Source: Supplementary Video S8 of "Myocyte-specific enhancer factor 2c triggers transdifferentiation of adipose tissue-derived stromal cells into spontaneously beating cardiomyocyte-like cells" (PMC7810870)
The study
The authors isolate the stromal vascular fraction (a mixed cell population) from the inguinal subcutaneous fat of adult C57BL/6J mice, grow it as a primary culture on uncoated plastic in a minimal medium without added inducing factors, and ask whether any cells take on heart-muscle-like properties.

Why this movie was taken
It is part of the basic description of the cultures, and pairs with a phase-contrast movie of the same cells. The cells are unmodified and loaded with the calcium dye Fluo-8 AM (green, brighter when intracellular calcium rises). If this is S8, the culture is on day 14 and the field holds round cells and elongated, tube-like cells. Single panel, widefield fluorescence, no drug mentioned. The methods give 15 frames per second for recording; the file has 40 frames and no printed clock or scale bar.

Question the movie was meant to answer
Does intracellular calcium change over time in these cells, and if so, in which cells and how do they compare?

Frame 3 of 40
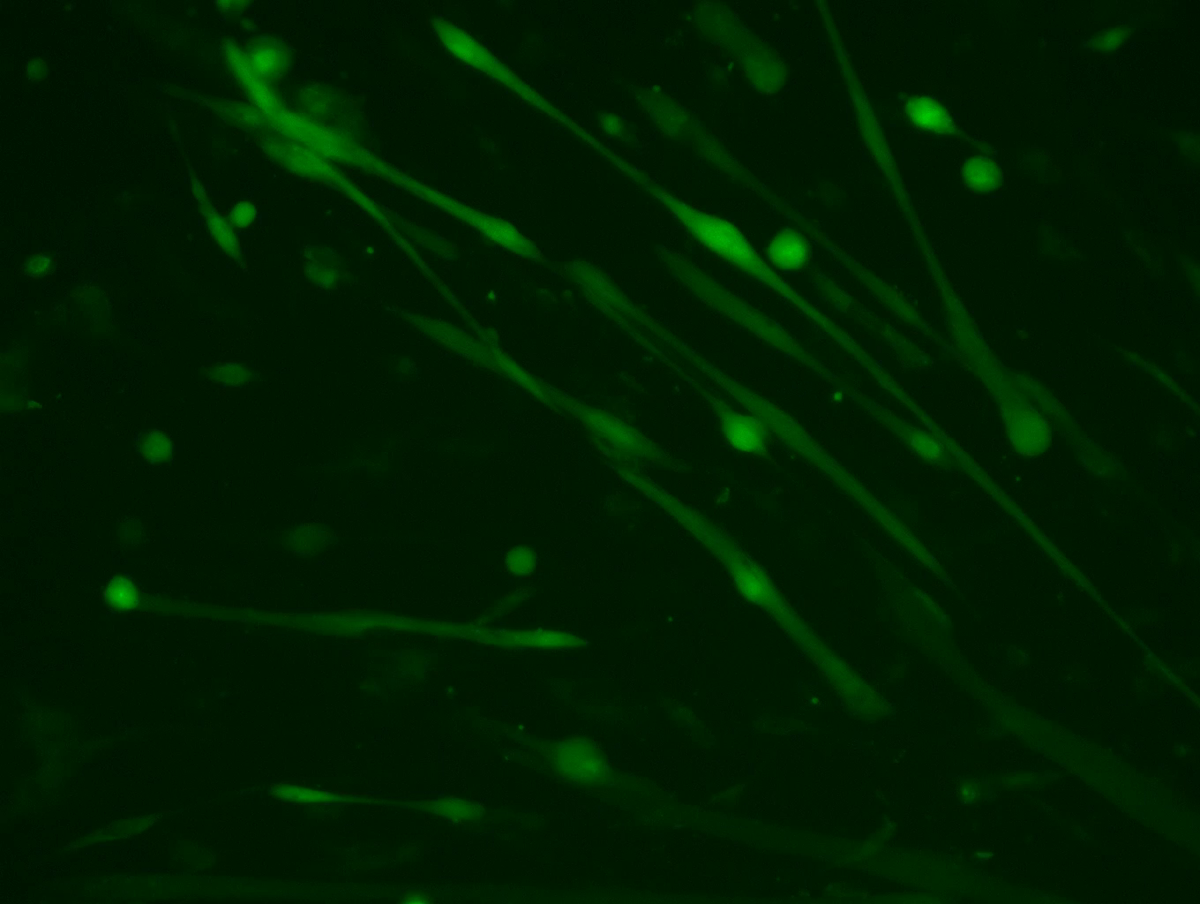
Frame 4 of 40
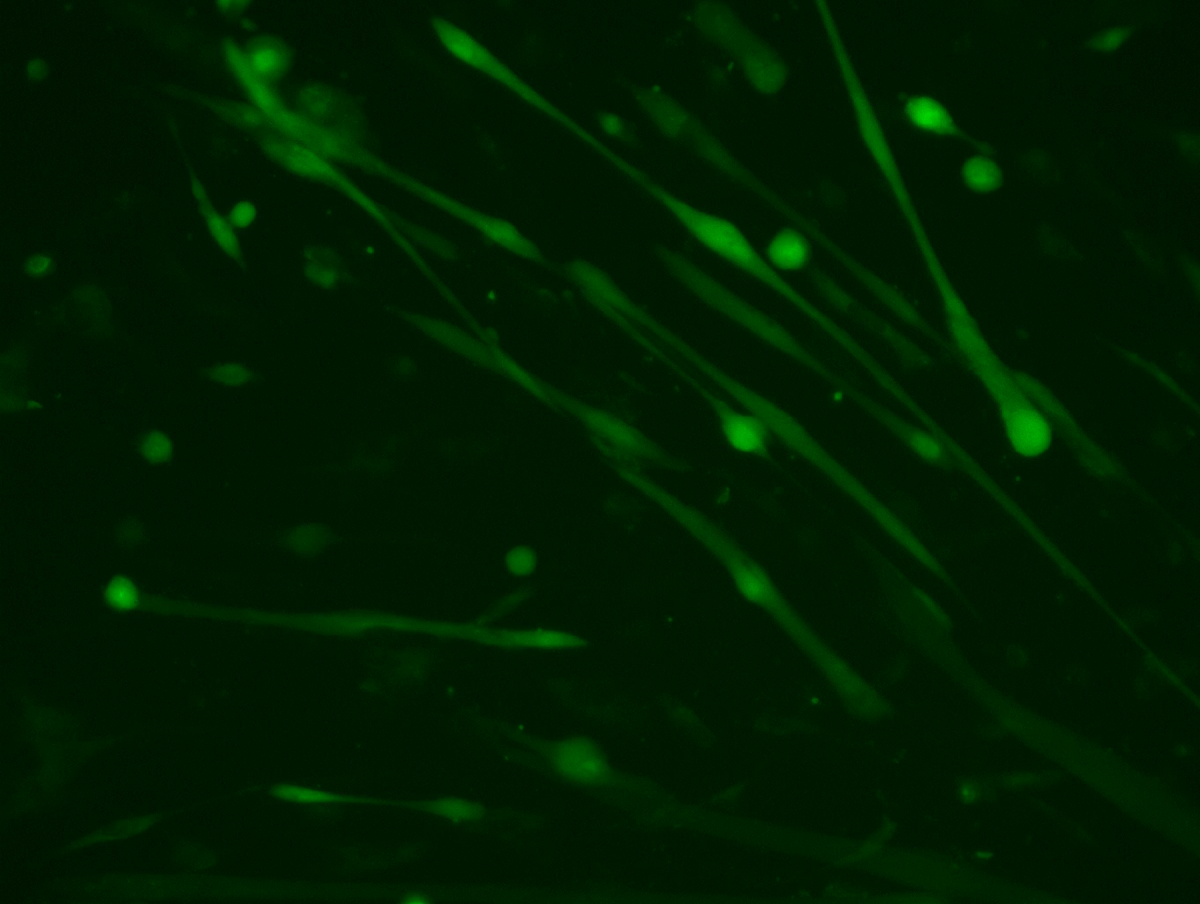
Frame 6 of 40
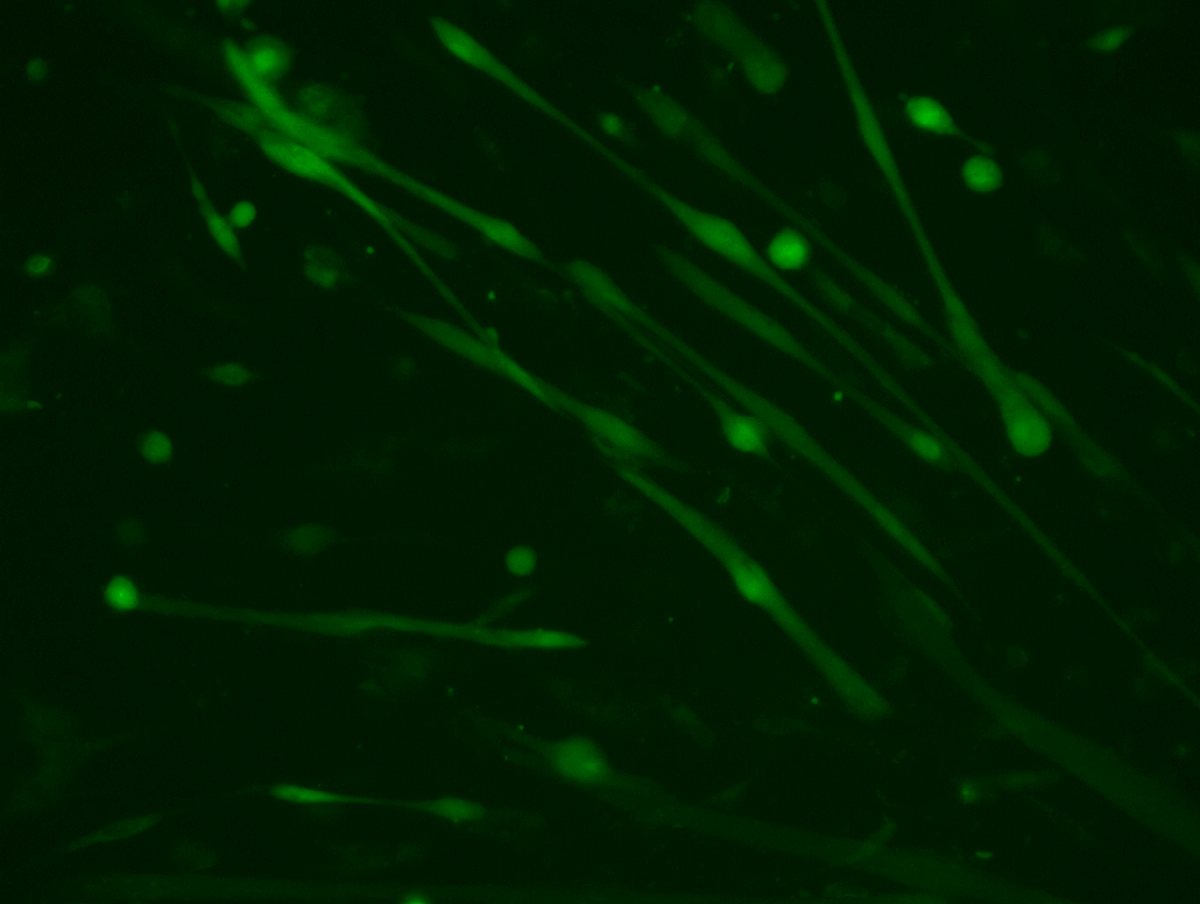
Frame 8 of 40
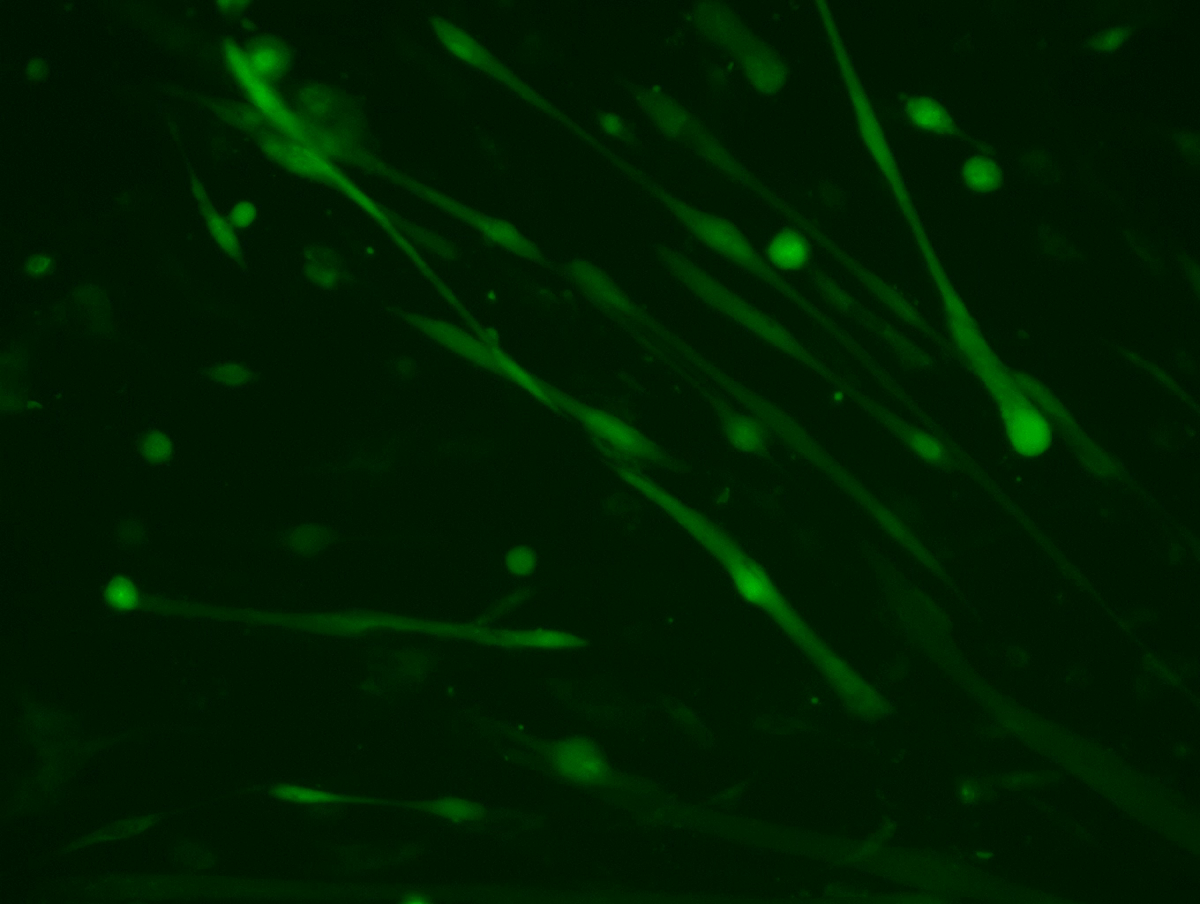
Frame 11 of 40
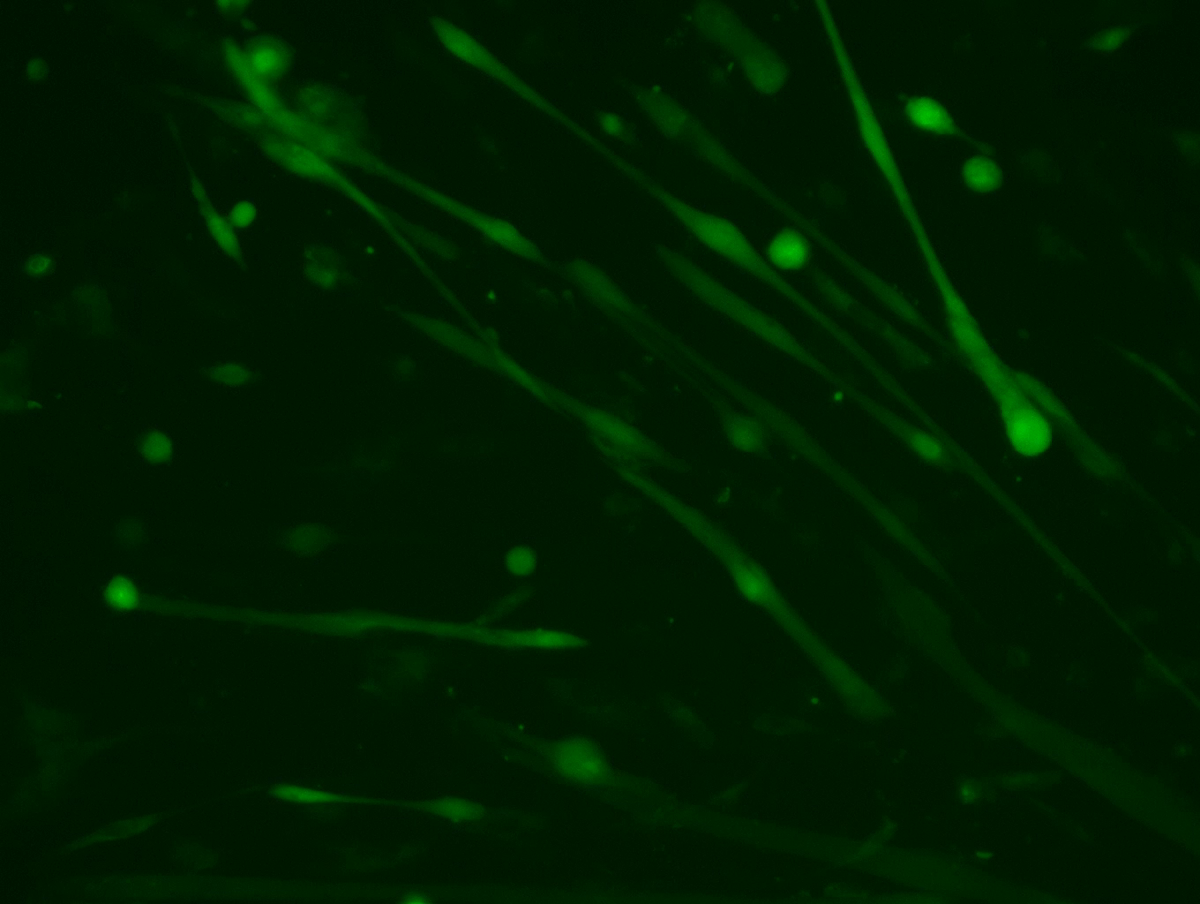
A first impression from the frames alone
The cluster tube's next interval depends on when the chain fires, suggesting feedback from chain to tube. The tube's intervals sort by chain timing. After tube beats with no chain response (3, 10, 19, 29) the next interval is 3 frames each time. After beats shared with the chain in the same frame (6, 13, 22, 32) it is 4 frames each time. After beats followed by the chain one frame later (17, 26, 36) it is 2, 3 and 2 frames. A pacemaker that is delayed or advanced according to when its neighbour fires would show mutual coupling, and the tube's apparent irregularity would then be an ordered response. The interval classes come from the frame-by-frame onsets in the notes; the coupling is inferred. Two regular clocks near a 3:2 ratio sampled coarsely could also give a repeating interval pattern, and light from the crossing cell could shift the apparent tube onset near the overlap.

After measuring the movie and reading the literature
A beating cell pauses longer after shared beats
In a young culture of beating cells grown from mouse fat, one cell waited longer before its next beat after all 4 beats it shared with a neighbouring cell than after all 4 beats with no neighbour beat, which hints that the two are weakly connected, but this is one pair of cells, eleven intervals and no experiment on cause.

What cannot be tested comes first. No cell was perturbed, so cause is open. The only independent movie agrees in direction but misses significance, and half of the proposed effect, shortening, fails on its own.

The movie shows fat-derived cells beating at their own rates. One is a tube leaving the crowded cluster; another is a thin chain crossing it. The first reader proposed that the tube's next interval depends on when the chain fires.

The observation holds. On the tube's far arm, clear of the chain, beats fall on the frames listed, and five chain regions agree on the chain's beats. With about three frames per beat, I fitted onsets within frames. The tidy integer classes blur but stay ordered: 3.1 frames when the chain is silent (n=4), 3.8 after shared beats (n=4), 2.6 when the chain fires mid-cycle (n=3). No single interval carries the result. Frame loss, stray light and repeated frames do not explain it.

Taken apart, the lengthening is the sound part: all four shared intervals exceed all four without a chain beat (p 0.014). Shortening is seen in two of three intervals (p 0.11). Onset errors of 0.3 frame would blur both. The classes were chosen after looking, and another large cell sorts the intervals partly.

Simple simulations with no influence of chain on tube reach the class effect in under 1% of runs, and the tube's previous interval does not predict the next out of sample. These figures make no allowance for the post hoc choice.

In phase contrast of the same field, four of four chain contractions begin with a tube contraction, and the next interval averages 16.7 file frames after three shared beats against 13.5 after four others (p 0.086). No mid-cycle beat occurs there. On day 28 cells fire together, so nothing can be compared.

The best reading is weak coupling between these two cells, in line with the lengthening by early stimuli known from stimulated human stem-cell-derived heart cells. Mutual coupling is untested: chain intervals are too few. The route, electrical or mechanical, is unknown; the paper shows connexin 43 between day-28 cells only.

The paper shows this field as stills and plots traces for the synchronised day-28 cluster. Rat fat-derived cells were described as independent early on. What would be new is one unstimulated example of a known behaviour. A faster recording with chain stimulation at set phases would decide; an unmoved next tube beat would refute it.

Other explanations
1. One-way tube-to-chain drive with an irregular tube. For: chain coincides with tube in 4 of 7 calcium beats and 4 of 4 contractions. Against: in the one-way models I simulated, the observed class effect arises in 0.2-0.8% of runs without and with negative serial correlation; those models do not cover every one-way scheme and ignore the post hoc choice. About 20%.
2. Two independent clocks plus frame rounding, or chance with classes chosen afterwards. For: period ratio 1.61, n=11, MOESM8 p 0.086. Against: sub-frame intervals of 2.17-3.99 are not a regular clock; independent surrogates give p 0.003 to 0.009 before any allowance for choosing. About 20%.
3. A third cell or a shared pull drives both. For: the cell at x 720, y 240 sorts intervals partly (eta2 0.62, p 0.02); many cells move together in phase contrast. Against: weaker than the chain. About 12%.
4. Optical leak, dropped frames. Against: checks. Below 3%.

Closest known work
Nearest: PMC12900431 (opened), phase response curves of human iPSC-cardiomyocyte spheroids under light stimulation: early stimuli have little effect or lengthen the cycle, stimuli after a discontinuity at phase 0.38-0.71 shorten it; said to agree with non-human cardiac oscillators and used to model parasystole. Same: lengthening early. Differs: controlled stimuli, many cells, other species. Left as new: only an unstimulated hint of the lengthening in one pair of fat-derived cells.
PMC5290532 (opened): rat SVF-derived beating cells; early calcium waves described as independent, concurrent beating after fusion; no timing analysis seen.
PMC517946 (opened): two rat myocytes synchronise about 90 min after contact, one stopping first.
PMC8178324 (opened): rules for synchronised intervals in cardiomyocyte clusters; no beat-by-beat resetting in the passages read.
PMC5684290, PMC3123623: search results only.

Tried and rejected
Dropped or duplicated frames: not found. Chain light leaking into the tube signal: not found. Tube history as predictor: in-sample R2 0.35, leave-one-out about 0. Dependence on any single interval: rejected by jackknife. Chain beats as equal-quanta doublets: single-onset fits give two amplitudes near 2:1 and the phase-contrast chain moves in two steps at some beats, but the equal-quanta fit is worse (rms about 2 vs 0.7, fewer parameters); left open. Reverse dependence, chain interval on tube phase: six intervals listed, too few to judge, so mutual coupling is untested. Other cells as timing source: weaker.

